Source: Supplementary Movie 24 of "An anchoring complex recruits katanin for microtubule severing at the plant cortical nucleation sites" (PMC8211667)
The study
The authors use live confocal imaging and mutants of Arabidopsis thaliana to study Msd1 and Wdr8, two proteins that form a complex, and katanin, an enzyme that severs microtubules. Most of the work is on the cortical microtubules of interphase cells; some of it looks at cell division.

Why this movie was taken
To follow katanin and Msd1 together in dividing epidermal cells of the primary root of wild-type seedlings (3 days old in the figure legend, 4 days old in the methods). Green is GFP-KTN1, the katanin p60 catalytic subunit; magenta is Msd1a-mCherry. There is no separate microtubule marker. It is a single merged panel. Images were taken every 30 s; the printed clock (minutes:seconds) runs from 00:00 to 46:00. In the matching figure, time zero is the beginning of nuclear envelope breakdown in the outlined cell; the yellow box here probably marks that cell. The scale bar is probably 10 µm, as in the figure, but this is not confirmed for the movie.

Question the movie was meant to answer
Where are katanin and Msd1a in a root cell as it divides, and how do their distributions compare over time?

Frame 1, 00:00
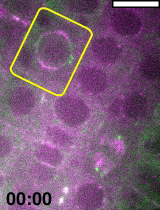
These are epidermal cells in the Arabidopsis root tip, which divide without centrosomes. Microtubules nucleate around the nucleus and along existing microtubules, and form in turn the preprophase band, spindle and phragmoplast, which builds the cell plate. In interphase cells, Msd1–Wdr8 is known to act at γ-tubulin nucleation sites, where KTN1, katanin's catalytic subunit, can sever daughter microtubules from their origin. The experiment asks whether the two proteins also share sites during division. With no microtubule marker, these arrays must be inferred.

The boxed cell is in late prophase, with its round nucleus still intact. Msd1a rims the nuclear envelope and thickens into two opposing caps along the cell's long axis, probably where the prospindle poles are organising. KTN1 is weaker and patchy, brightest on the nuclear flank between the caps, so the two proteins already differ in distribution. Most neighbours have dark, round nuclei in diffuse cytoplasmic signal, consistent with interphase; their interiors retain Msd1a-channel signal but little KTN1, although background could contribute.

Below and beside them, one cell holds two Msd1a masses on either side of a weakly labelled gap, each with a compact KTN1 focus on its outer face. This fits a spindle, with Msd1a on the half-spindles and KTN1 at the poles; a phragmoplast would more likely show flat bands close to the division plane. Near the bottom, two bright foci about 2.5 µm apart (if the bar is 10 µm) carry both proteins, possibly the edge of a late phragmoplast.

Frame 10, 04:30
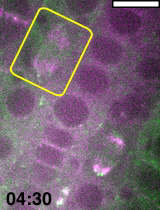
The boxed cell has passed from envelope breakdown to a bipolar spindle in under five minutes. KTN1 enters the nuclear interior from 00:30 and by 02:00 is at least as strong there as in the cytoplasm, as expected if the failing envelope admits cytoplasmic KTN1. Msd1a leaves the nuclear flanks and concentrates in the two polar caps, strongest at 02:00–02:30. Small KTN1 foci appear beside the caps by 02:00, peak around 02:30–03:00 and then weaken. By 04:30 Msd1a fills two broader, fainter half-spindles separated by a weaker midzone, where chromosomes probably sit. Msd1a has probably spread with nucleation sites into the growing spindle body. KTN1 is then a faint haze across the whole spindle region, midzone included, with a few foci near the poles; the haze may simply be cytoplasm free of vacuoles.

The other dividing cell is a spindle entering anaphase. Its Msd1a halves move apart and, between 03:00 and 04:00, condense into bright polar crescents, probably as kinetochore fibres shorten. KTN1 remains on their outer faces, adjacent to Msd1a with only partial overlap, possibly acting on microtubule ends at the poles.

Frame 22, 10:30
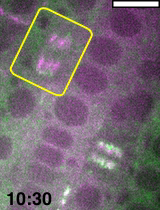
The lower-right cell has moved from late anaphase to building a phragmoplast, and its two proteins have come together. At 05:30 Msd1a and KTN1 ring each separated pole, probably around the decondensing daughter chromosomes and reforming nuclear envelope. Over the next two minutes the signal shifts to the inner faces, and by 08:00–08:30 it forms two parallel bands that then lengthen sideways. The bands flank a weakly labelled midline, where the cell plate probably assembles. KTN1 is now strong and overlaps Msd1a much more than on the spindle, but not exactly: in both bands KTN1 peaks about 0.2–0.3 µm farther from the midline (if the bar is 10 µm). In other Arabidopsis work katanin is held at this distal zone by CORD4 and CORD5 and trims microtubules there (PMC10095862). Msd1a could mark nucleation sites slightly nearer the plate, with katanin outside them.

The boxed cell holds a faint bipolar spindle until about 09:30, consistent with metaphase. By 10:30 Msd1a sharpens into bright streaks in both half-spindles, with weak KTN1 on the poleward side of one, probably marking anaphase onset.

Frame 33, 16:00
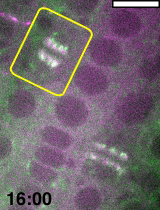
The boxed cell completes anaphase and builds a phragmoplast, repeating the sequence in its lower neighbour. Its Msd1a masses move apart from about 5.7 to 8.9 µm between 10:30 and 12:00 (if the bar is 10 µm). At 11:30 the polar crescents are still mostly Msd1a; KTN1 joins strongly by 12:00–12:30, and by 13:00 both proteins surround each pole, probably around daughter chromosomes and reforming envelopes. By 14:00 both are brightest on the inner, division-plane side, but KTN1 clears the poleward side more slowly than Msd1a, leaving scattered puncta at 15:00 as paired bands form. Nucleation sites may be shifting from old spindle poles to the phragmoplast, with katanin lingering to release or clear polar microtubules; severing itself is not visible. In the new bands KTN1 peaks about 0.25 µm farther from the midline than Msd1a, as in the neighbour, consistent with katanin at the distal zone.

The older phragmoplast lengthens from about 6 to 10 µm while its bands become thinner and beaded. Both proteins persist along them, so the centre has not yet cleared.

Near the bottom, the short double-labelled structure along the division axis fades by 13:00, possibly a phragmoplast edge finishing at the cell wall.

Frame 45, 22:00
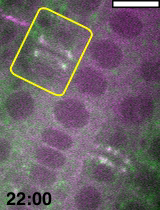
The boxed cell's phragmoplast is changing from a compact disc to an expanding ring. Its paired bands lengthen about 1.6-fold toward the side walls while their middles dim from about 18:00, and by 21:00–22:00 KTN1 and Msd1a remain mainly as four foci, one pair at each edge. In other plant cells, central phragmoplast microtubules depolymerise as the cell plate matures and new ones form at the leading edge (PMC5443160). Msd1a probably follows nucleation to that edge, where katanin could release or trim microtubules. Both proteins dim together in the centre, with no clear order of loss. The two bands also draw together, by roughly a tenth, and KTN1's outward offset from Msd1a becomes smaller after about 17:30, so the two sets of microtubules may be shortening. Low-KTN1 zones beside the bands probably mark reforming nuclei that exclude KTN1 again.

The older phragmoplast widens little more. Its bands fade into irregular foci, some still central at 22:00, rather than clearing from the middle. This optical plane may graze its ring, or leftover microtubules may persist there.

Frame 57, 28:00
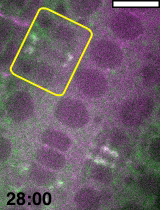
The boxed cell's phragmoplast is now an expanding ring with an empty middle, growing unevenly. The last band remnants disappear by about 25:00, leaving KTN1 and Msd1a only in paired foci at the two edges. One pair advances about 1.7 µm toward its side wall (if the bar is 10 µm), while the opposite pair hardly moves and weakens, probably because that edge is nearing its wall. The foci of each pair also draw about a tenth closer together, mostly between 24:00 and 26:00. If they mark the outer, minus-end sides, phragmoplast microtubules are shortening slightly. In other studies katanin trims them there, which would fit KTN1's position, but severing is not seen.

The older phragmoplast still does not clear from the middle. Its scattered foci regroup into two beaded, double-labelled bands by 24:00, while the separate foci at its outer edge fade by about 26:30. Its extent falls from about 11 to 7 µm in this abrupt way, rather than by steady retreat. That edge may have reached its wall and disassembled, or left focus. The bands that remain favour the grazing-plane reading: we probably see an arc of the ring's edge.

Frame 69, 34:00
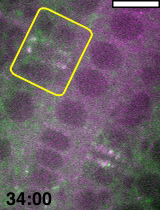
The boxed cell keeps its ring-shaped phragmoplast at the late, slow stage of cell plate growth, with neither edge clearly advancing. The pair beside one side wall stays put, dims around 31:00–33:00 and is bright again by 33:30–34:00, so microtubules probably persist at that edge. The opposite pair breaks into several puncta from about 30:00, and by 32:00–33:00 forms two short, Msd1a-rich bands extending back toward the cell centre. New assembly in the cleared middle is possible, but a shift in focal plane that brings an arc of the ring into view is more likely, since neighbouring nuclei also change outline.

The older phragmoplast stays about 7–8 µm long, with no further retreat. Both proteins lose about a third to a half of their band signal between 29:00 and 30:00, and Msd1a largely recovers by 34:00 while KTN1 recovers less. This is not steady disassembly, and a changing optical slice could explain it.

Near the bottom, two KTN1-rich foci with little Msd1a flicker and mostly fade by 33:00. They could be late phragmoplast edges or cortical or nuclear-surface KTN1; no paired bands identify them.

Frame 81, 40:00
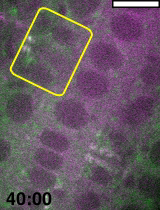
The boxed cell is finishing its cell plate one side at a time. The Msd1a-rich bands facing the far wall condense by 35:00 into a short line along the division axis slightly nearer that wall, then fade and are gone by 37:00. That edge has probably reached the wall and disassembled, although it could have left the focal plane. The opposite double-labelled pair shifts outward by roughly half a micron by 36:00 and changes little more through 40:00, joined by some KTN1-rich signal. Both proteins therefore remain where phragmoplast microtubules probably persist.

The older phragmoplast regains two continuous, double-labelled bands by 36:00, brightest at 37:00. Its outer end then draws back by about 1.5 µm by 39:00 while the other end holds, and both proteins lose about 40% of their band signal by 40:00. Disassembly from that end would fit, but a changing optical slice through the ring could also produce it.

Near the bottom, KTN1 is briefly joined by Msd1a at 36:00, becomes KTN1-rich foci by 38:00, then mostly fades. Without paired bands, this may be a late phragmoplast edge or another small microtubule array.

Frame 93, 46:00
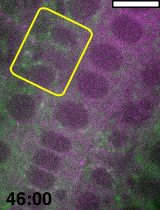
Both dividing cells are dismantling their last phragmoplast microtubules and returning toward interphase. In the boxed cell, the double-labelled foci at the remaining wall break up and weaken after 42:00, and no distinct pair is left by 44:00. The plate has probably reached that wall too, though attachment itself is unlabelled. From 42:00, KTN1-rich puncta and short lines, with some Msd1a, appear around the daughter nuclei, often on their division-plane sides. They may mark new microtubule arrays at the nuclear surface, a known nucleation site after plant division (PMC10095862). The nuclei look rounder and exclude KTN1 clearly.

The older phragmoplast continues its decline; a slight KTN1 rebound at 40:30 does not last. It shrinks to a few foci by 43:00, and the band nearer the lower nucleus is lost by about 44:30, before the other. By 46:00 both are gone, while a diffuse KTN1 patch remains near the upper nucleus. The two proteins therefore leave the phragmoplast at about the same time here. Disassembly is likely, although focal drift could contribute.

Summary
Without centrosomes, a root cell moves microtubule nucleation from the nuclear envelope to the spindle, then to the phragmoplast that builds the cell plate. Msd1a probably follows these nucleation sites; KTN1 can sever microtubules, though neither microtubules nor severing is visible here. In the boxed cell, Msd1a caps the prophase nucleus at 00:00, gathers at the poles around 02:00 as KTN1 floods the nucleus, and fills both half-spindles by 04:30. Anaphase probably starts near 10:30. KTN1 joins Msd1a strongly by 12:00–12:30, and both surround the poles at 13:00, then form paired phragmoplast bands by about 15:00. The bands widen and clear centrally by 22:00–25:00, as expected of an expanding ring. One edge disappears by 37:00 and the other by 44:00, probably as the plate meets each side wall. By 46:00 two KTN1-excluding daughter nuclei are evident. The lower-right cell runs ahead, from a spindle at 00:00 to phragmoplast bands by about 08:30 that are lost by 46:00; focal drift makes its later changes uncertain.

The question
The movie answers this partly: it is clear for spindle and phragmoplast, weaker elsewhere. Msd1a dominates the prophase nuclear caps (00:00) and half-spindles (04:30, 10:30), while KTN1 is on the nuclear flank, then in small foci at or beside the poles and a faint haze. From late anaphase they largely overlap around the poles (13:00), on phragmoplast bands (lower cell, 10:00) and at the expanding edges (22:00). The overlap is not exact: in the young phragmoplasts of both cells KTN1 peaks about 0.2–0.3 µm farther from the midline than Msd1a (if the bar is 10 µm), an offset that shrinks later. At 14:00 both are concentrated toward the division plane, but more KTN1 lingers poleward. Late signals (34:00–46:00) are weak and mixed. With two division cells, one optical plane and no microtubule marker, shared location does not show binding or severing, and the preprophase band is not resolved.

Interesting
KTN1 accumulates strongly only from late anaphase and clears the poles after Msd1a. Mitotic exit may license katanin recruitment, perhaps through falling CDK activity. The timing is fairly secure, seen in two cells; the cause is a guess. Msd1–Wdr8 is reported not to be required for mitotic microtubule functions (PMC10095862), so Msd1a's earlier arrival need not mean that it recruits katanin. Quantify KTN1 in *msd1* or *wdr8* mutants and under CDK inhibition.

KTN1 lies just outside Msd1a in new phragmoplasts, where CORD4 and CORD5 are known to hold katanin (PMC10095862). Katanin may trim minus ends beyond the Msd1a-marked sites. The offset is small but symmetric in two cells, so I am moderately sure of it; the function is a guess. Image both with microtubules and γ-tubulin in *cord4 cord5*.

The boxed cell loses one phragmoplast edge about seven minutes before the other. Its plate may attach one side at a time, which could reflect an off-centre nucleus. I am moderately sure; volumetric imaging with a plate and membrane marker would exclude focal drift.

From 42:00, KTN1-rich puncta, some with Msd1a, appear around the daughter nuclei. Whether katanin releases microtubules from post-division nucleation sites is unknown (PMC10095862). Confidence is low because the signal is weak. Compare microtubule release there in *ktn1* mutants.

